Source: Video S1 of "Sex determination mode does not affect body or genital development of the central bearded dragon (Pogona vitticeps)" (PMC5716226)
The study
The authors incubate eggs of the central bearded dragon, Pogona vitticeps, at 28 or 36 °C, from mothers that are either ZW females or sex-reversed ZZ females. They build a staging table of the embryo's external development, with a focus on limbs and genitalia, and compare the treatments.

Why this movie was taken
It belongs to the description of the earliest stages. It shows one live embryo on the day the egg was laid (oviposition). Eight eggs were sampled that day, from two ZZ and two ZW mothers; which mother this embryo came from is not stated. Embryos of this set were staged and photographed under a dissection microscope before fixation. There is no stain or fluorescent marker; colours are those of the tissue and lighting. It is a single view, apparently filmed off a monitor, and the last frame is closer in than the first. The caption names one structure, the endocardial tube (future heart). No clock, scale bar or frame rate is given.

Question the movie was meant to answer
What does a living embryo look like on the day of laying, and what, if anything, changes in it during the clip?

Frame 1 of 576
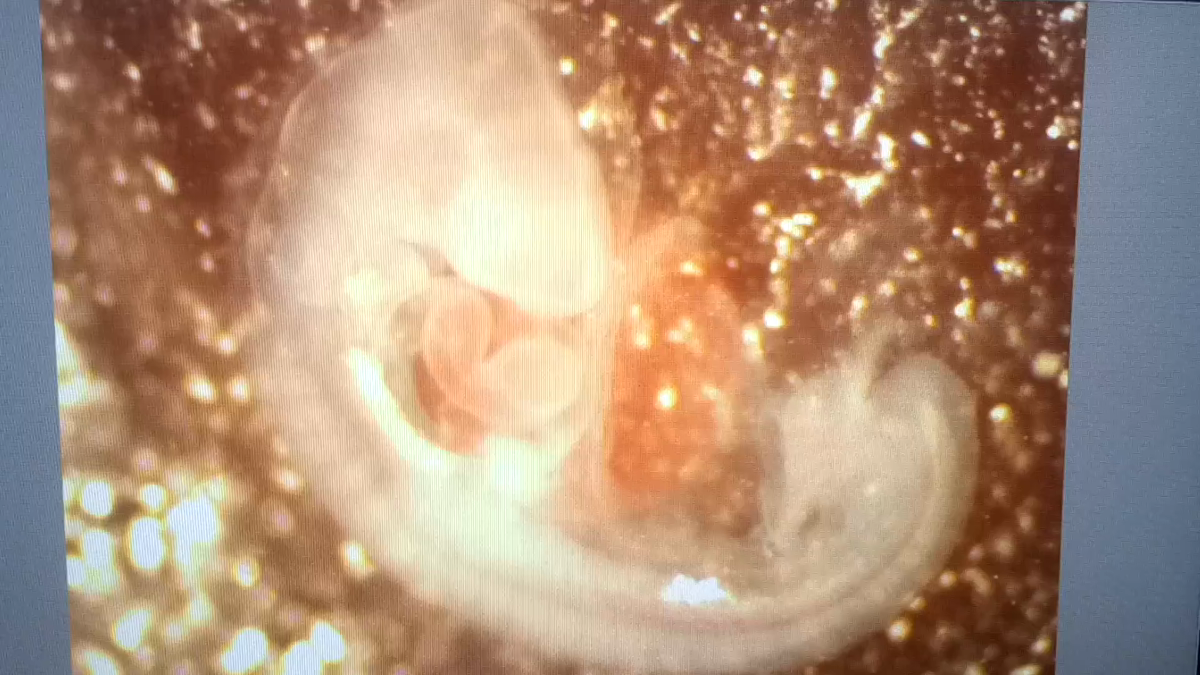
This bearded dragon embryo has already built its basic body plan by the day of laying, as is usual in squamates, whose eggs develop for some time inside the mother. The brain has expanded into a bulky, translucent head flexed over the chest, the trunk curves beneath it, and the tail end curls inward. I cannot make out clear limb buds or eye pigment, which fits a stage before most limb and genital outgrowth.

The heart lies in the space between head and trunk. It has bent into a loop of rounded, thin-walled segments, and their faint red tint suggests they already hold blood. In other amniotes at this stage, an endocardial lining is wrapped by myocardium, and contraction sweeps from the venous inflow toward the outflow, pushing blood through the pharyngeal arches and out to the yolk vessels. The redder tissue beside the heart, outside the body wall, is probably blood-rich extraembryonic tissue.

Incubation at 28 or 36 °C has not yet had time to act, and neither sex nor maternal genotype can be read here. The movie therefore sets a baseline, and the heart is the likeliest part to change within a short clip. One frame cannot show whether it is beating.

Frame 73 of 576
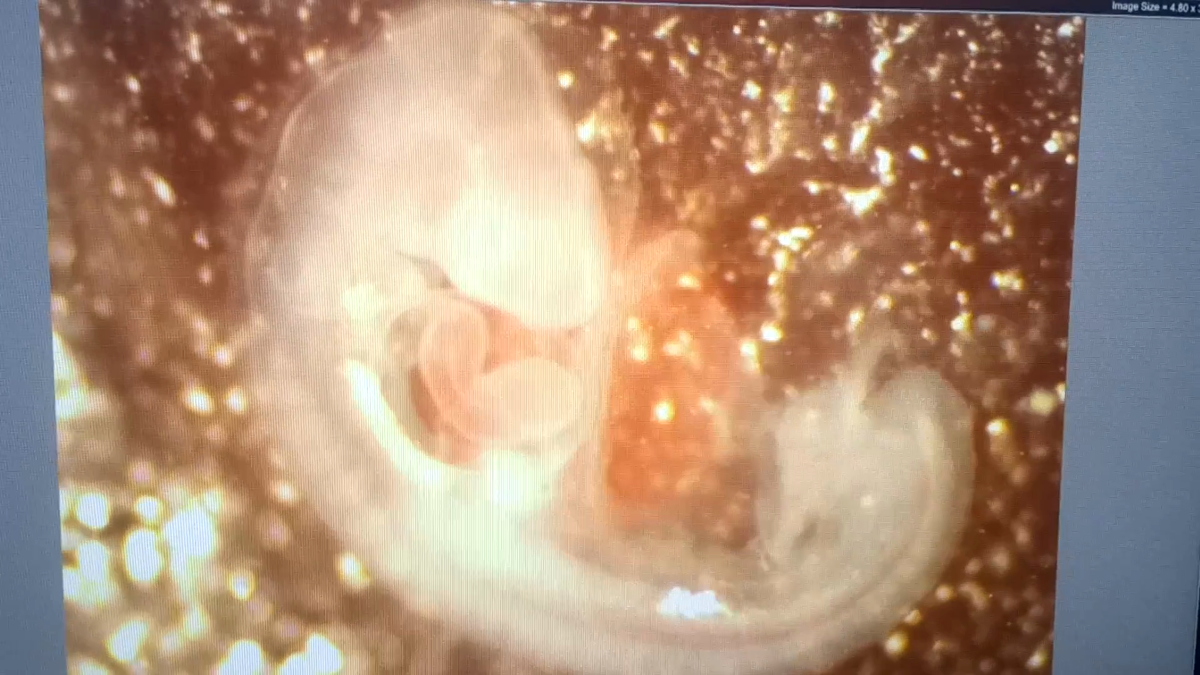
The heart is beating, which settles the question left open at the first frame. Head, trunk and tail hold still relative to one another, apart from a shared drift of the camera, while the looped tube runs through one full beat. It starts narrow, with the upright limb slim and the segment nearest the chest wall stretching into a long, low oval by about frame 25. The bend between them refills slowly, then swells fast to its fullest near frame 45. It narrows again while the chest-side segment shortens into a round knob tucked against the upright limb near 53, and by now that segment is stretching out again. A return to the starting shape points to contraction and refilling rather than growth.

In other vertebrate embryos, such beats are myogenic: activation spreads between coupled myocardial cells before nerves arrive, and the muscle squeezes blood through the endocardial tube. That is probably happening here, though I cannot see blood leaving the heart, and without a frame rate the heart rate is unknown. The trunk shows no body-wall twitching.

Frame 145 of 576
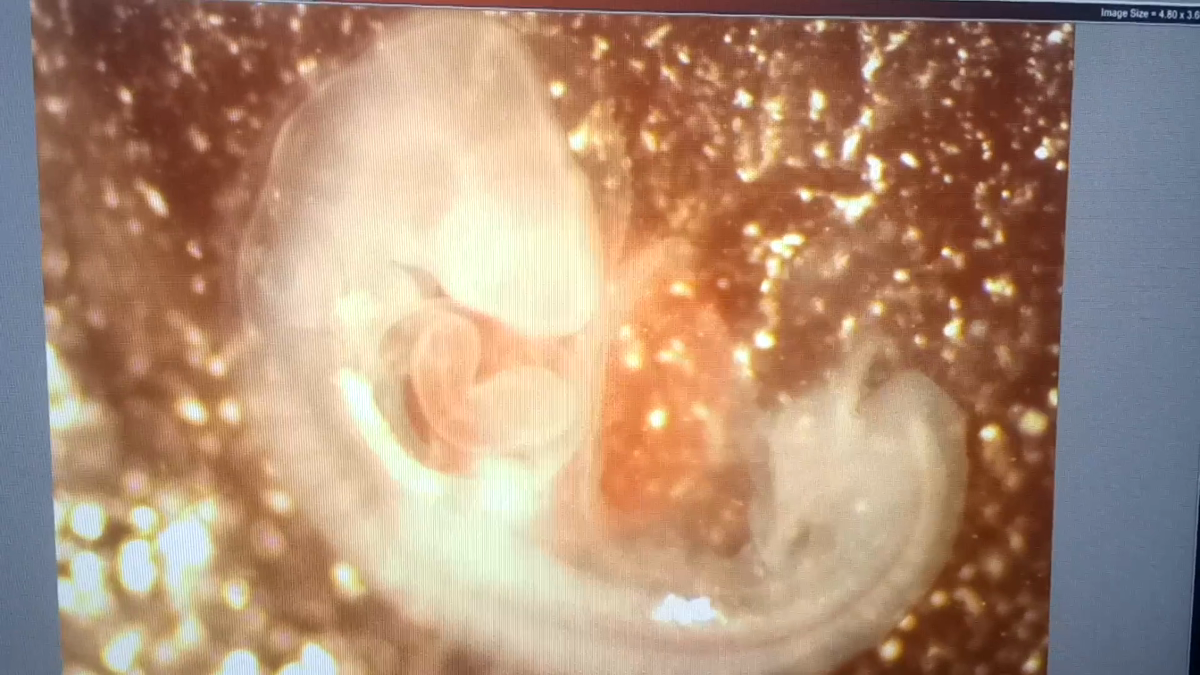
The heart completes another beat. The bend refills slowly through the first part of the interval, then swells fast to its fullest near frame 107, about 62 frames after its last peak near 45, so these are consecutive beats. It then narrows to its slimmest near 124, while the chest-side segment, rounded and tucked against the upright limb near 115, swings back out and lengthens. It ends as a long oval with the cleft reopened, which supports repeated contraction rather than growth.

The upright limb shows a reddish core inside a paler rim, probably the endocardial lumen with wall around it, although the cavity behind is also reddish and could show through. In other amniote embryos, that wall includes cardiac jelly, a soft matrix between endocardium and myocardium. It acts as a filler that lets a thin muscle layer close the lumen at the end of contraction and limits backflow before valves form [PMC6463132]. Whether it does so here cannot be resolved.

Head, trunk and curled tail hold their posture, so the beat remains the only clear movement by the embryo itself.

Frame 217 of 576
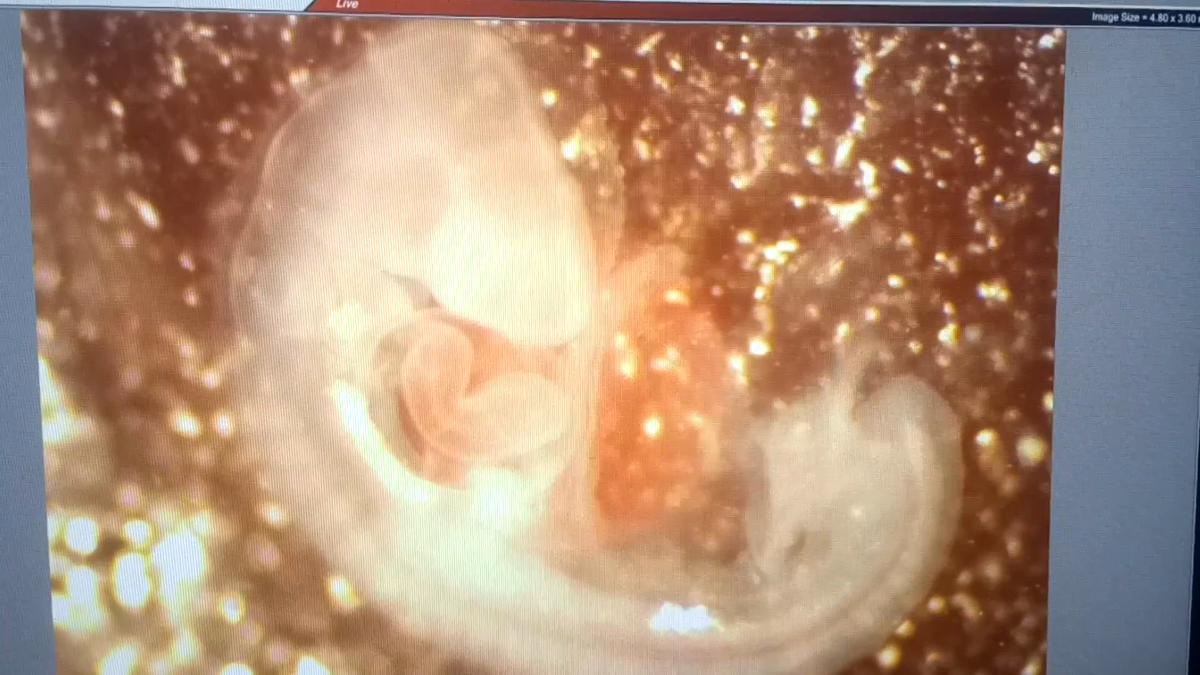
The heart beats again on the same schedule: the bend is fullest near frame 170, some 63 frames after the last peak, and slimmest near 186. The chest-side segment is tucked against the upright limb near 178, nearly closing the cleft, and has swung out into a long oval by about 206. Now the bend is slowly refilling, and the two limbs meet at an open, V-shaped notch. Their outer edges run together around the bend, which fits one continuous, looped tube rather than separate chambers. In other amniotes, looping brings the future atrium and ventricle into position before septa divide them, but I cannot assign those identities here.

The redder tissue outside the body wall does not move with the heart. Two patches beside the chest-side segment brighten and dim with each beat, but in opposite phase and level with that segment's upper and lower edges. Light passing the moving heart explains this better than vessel pulsation, so extraembryonic flow remains an inference. In an ectotherm, beat rate depends strongly on current temperature, which is not given. Head, trunk and tail still show no movement of their own.

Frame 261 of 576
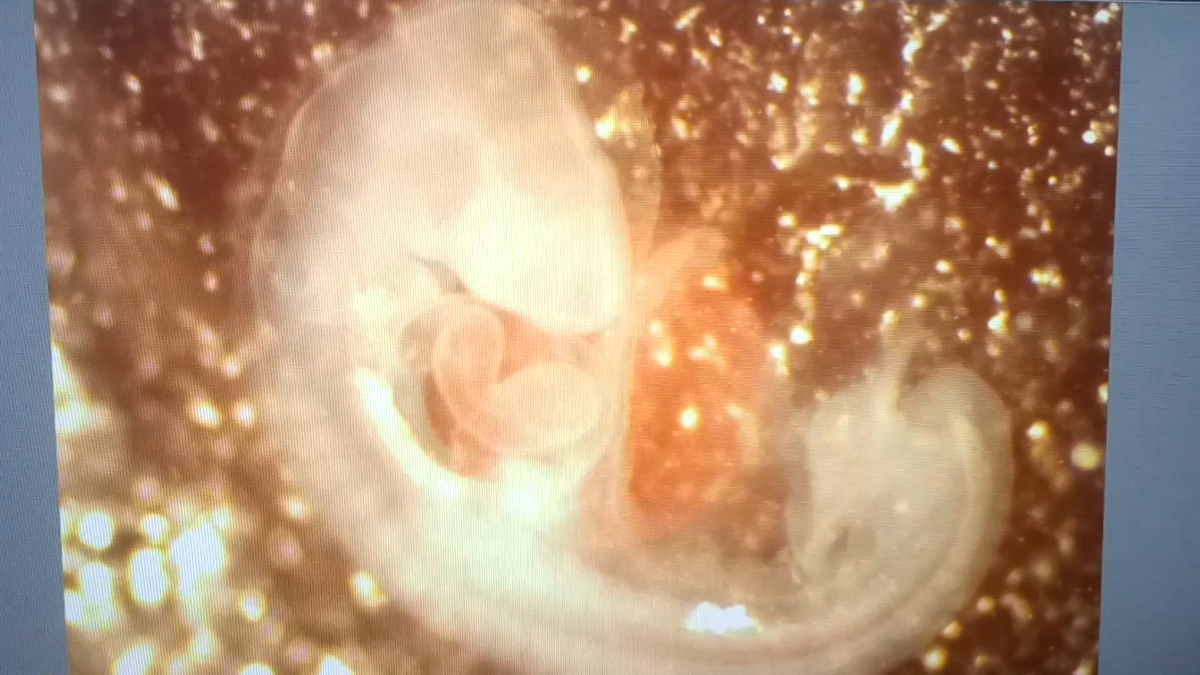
The heart fills and contracts once more, with the bend fullest near frame 235 and slimmest near 251, again about 64 frames after the previous beat. The chest-side segment tucks against the upright limb near 242 and is now swinging back out, reopening the notch. Four peaks in a row at 62 to 65 frames make the rhythm regular, as expected if one group of pacemaker cells drives the coupled myocardium.

The upright limb now holds a slightly redder core toward the bend than at the last note. Blood may be part of the reason, but the cavity behind the heart is reddish too, and I see no moving blood cells, so the colour does not show where blood has gone.

The myocardium evidently remains excitable in the exposed embryo. In other vertebrate embryos, blood flow and wall stretch also help shape the heart, so early beating influences its growth as well as circulation; this clip is too short to show that. Head, trunk and tail still hold their posture.

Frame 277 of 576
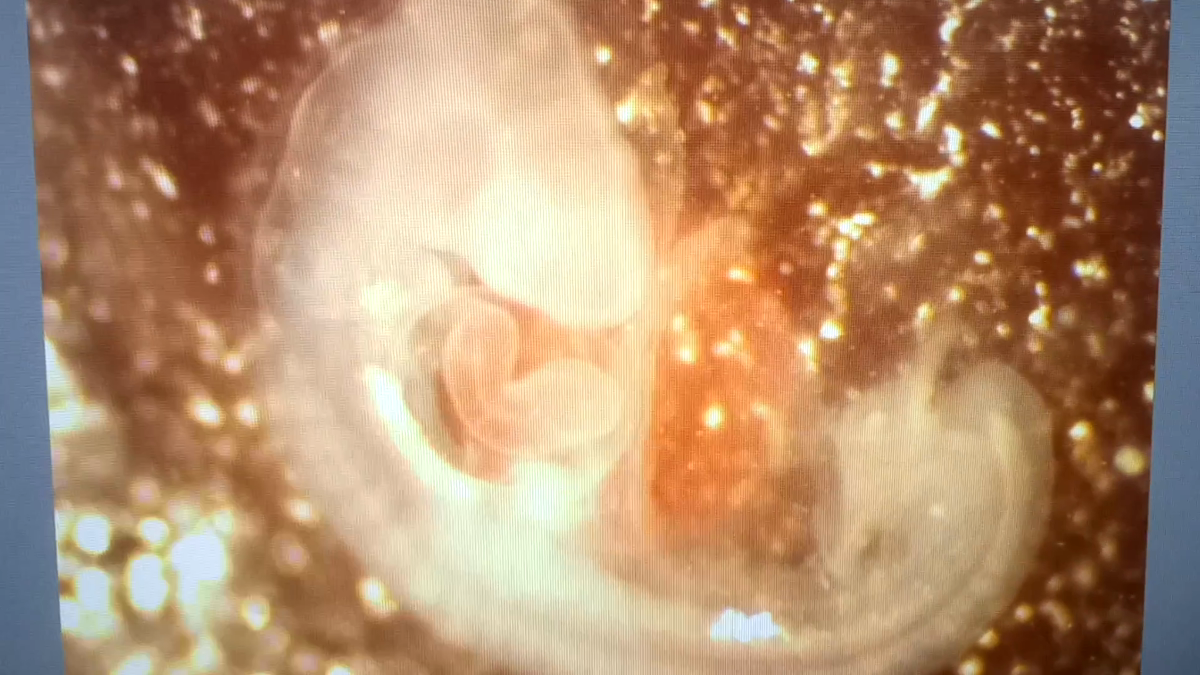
Over this short interval the heart passes from the end of a contraction into relaxation, so I see only part of a beat. The chest-side segment goes on lengthening to its longest, lowest oval near frame 270, opening its notch with the upright limb. The bend, slimmest near 251, is already creeping outward again. The longer chest-side segment is therefore not a sign of emptying: its wall is probably slackening and stretching as the tube refills slowly. In chick hearts of about this kind, the compressed cardiac jelly is thought to spring back and help draw blood in [PMC6463132]; that cannot be tested here. Brightness and contrast shift across the whole scene, so I draw nothing from the change in core colour.

A pale strand still runs from the curled tail region into the surroundings and moves only with the tail. It is probably extraembryonic membrane, such as amnion or allantois, though its attachment is unclear. Head, trunk and tail keep their posture; their apparent enlargement comes from the closer view, not growth.

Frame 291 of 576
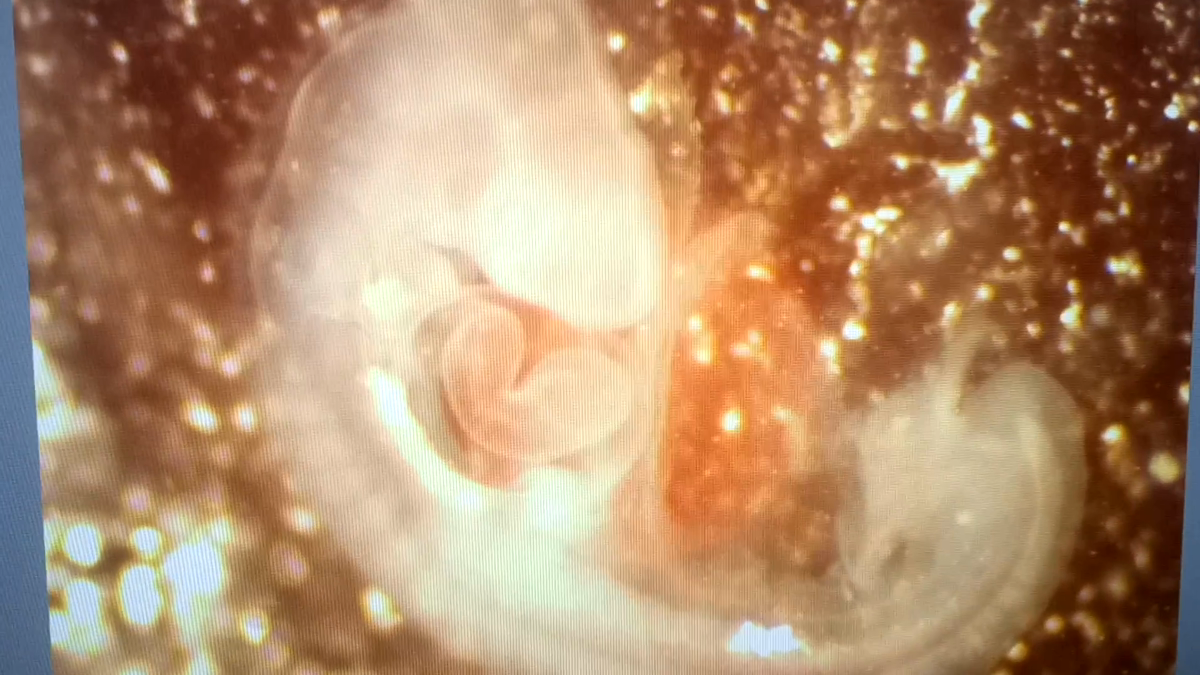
The heart moves from slow to fast filling. The bend creeps outward for most of the interval, then swells quickly near the end, and its outer edge becomes one smooth curve with a V-shaped notch on the inner side. At the same time the lower wall of the chest-side segment, farthest from the bend, is already drawing inward while its upper edge rises. The late, quick swelling of the bend could therefore be blood pushed in from the chest-side segment, or from a part of the tube hidden behind, rather than passive refilling alone. I see no blood cells to choose between them.

The bend changes shape along with the limbs, so it is probably contractile wall rather than a passive connection. In other amniotes, the outer curve of the loop is where the ventricle later balloons out, while the inner curve stays tight; here I can see the geometry but not chamber identity.

The strand near the tail does not pulse visibly, and the body holds its posture.

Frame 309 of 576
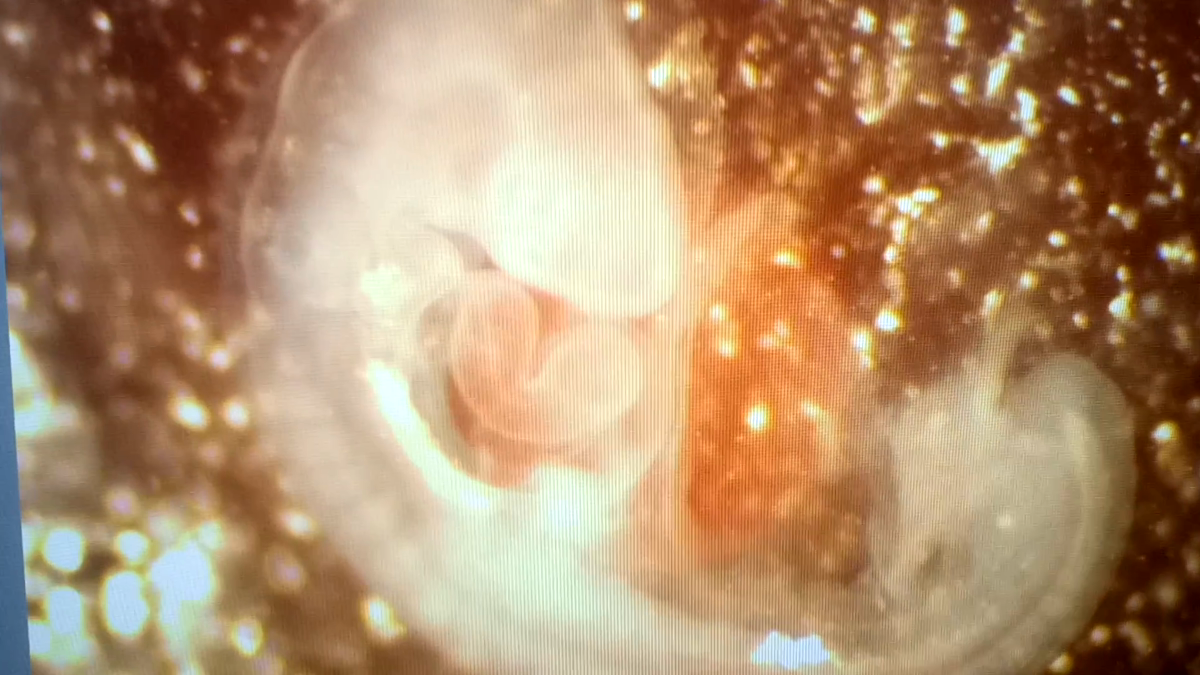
The heart reaches its fullest and starts to contract. The bend's lower wall is farthest out near frame 295, its outer side near 298 and the upright limb near 300, so contraction seems to run around the bend and up the upright limb. By now the bend is about half narrowed and the gap beside it has reopened. Meanwhile the chest-side segment shortens into a round knob tucked against the upright limb, uppermost near 306, which presses the notch to a thin cleft. The thin cleft thus marks a shift of the loop as it contracts rather than a full, resting heart.

I see no pause at full size: fast filling passes straight into contraction. In other vertebrate embryos, a few cells at the inflow end set the rhythm, and the myocardium downstream follows in sequence.

The upright limb and bend again show a pale rim around a pinker interior, consistent with wall around a lumen, though the layers cannot be separated. The strand near the tail shifts only with the embryo, whose posture is unchanged.

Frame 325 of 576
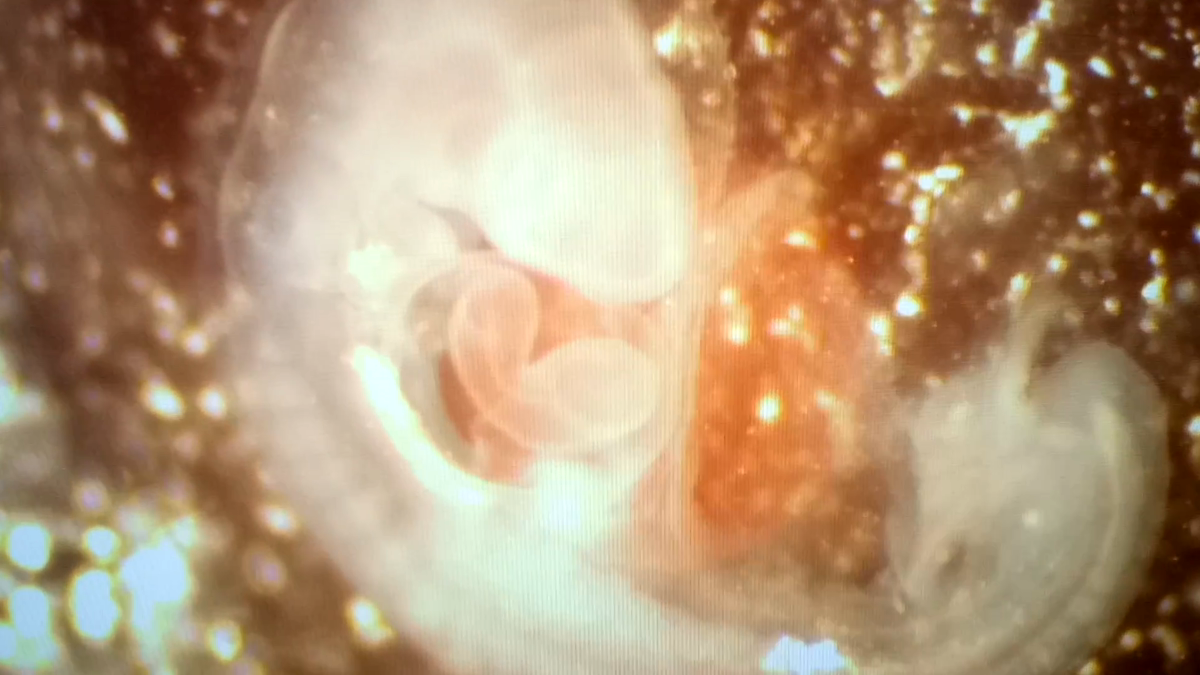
The bend finishes contracting while the chest-side segment relaxes. The bend's wall keeps drawing inward to its slimmest near frame 315 to 318, widening the reddish gap beside it. The chest-side segment, a tight round knob at the start, swings away from the head and lengthens into an oval; half of that swing is done near 318, and the notch opens with it. Its outline does not shrink as it does so, so the open notch shows the segment moving and stretching, not emptying.

One part of the tube is therefore re-extending while its neighbour is still squeezed. This is the clearest sign so far that the limbs act in sequence, as when activation spreads through coupled myocardial cells. A squeezed bend could also help keep blood from slipping back, though flow is not visible.

In the narrowed bend a fine inner contour appears well inside the outer wall. It is probably the edge of a collapsed lumen, with thickened wall around it. Body posture is unchanged.

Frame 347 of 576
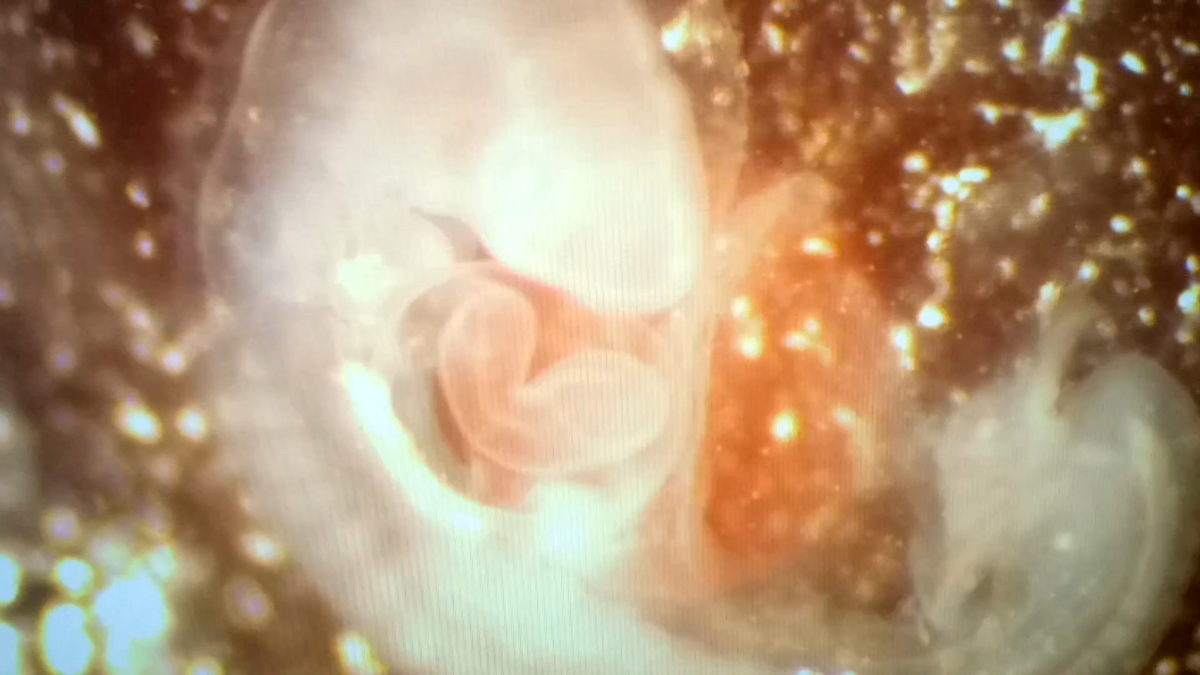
The heart refills slowly. From its slimmest state the bend's outer wall creeps outward through the interval, gradually closing the dark gap beside it, but the quick swelling seen in the last beat has not yet come. The chest-side segment first finishes lengthening, lying lowest and flattest near frame 333. It then begins to turn: its lower wall starts to draw inward, while its upper edge has risen only a little.

Slow outward creep with no visible squeeze elsewhere fits a relaxing myocardium, stretched by returning blood or by recoil of the wall. The inner contour in the bend moves outward with the wall, as expected if the lumen is reopening. The chest-side segment is the first visible part to change direction, which hints that the next contraction may start there or in tube hidden behind it. I see no moving blood cells, so flow direction remains a guess.

Faint repeated blocks along the back are probably somites; the trunk shows no twitching.

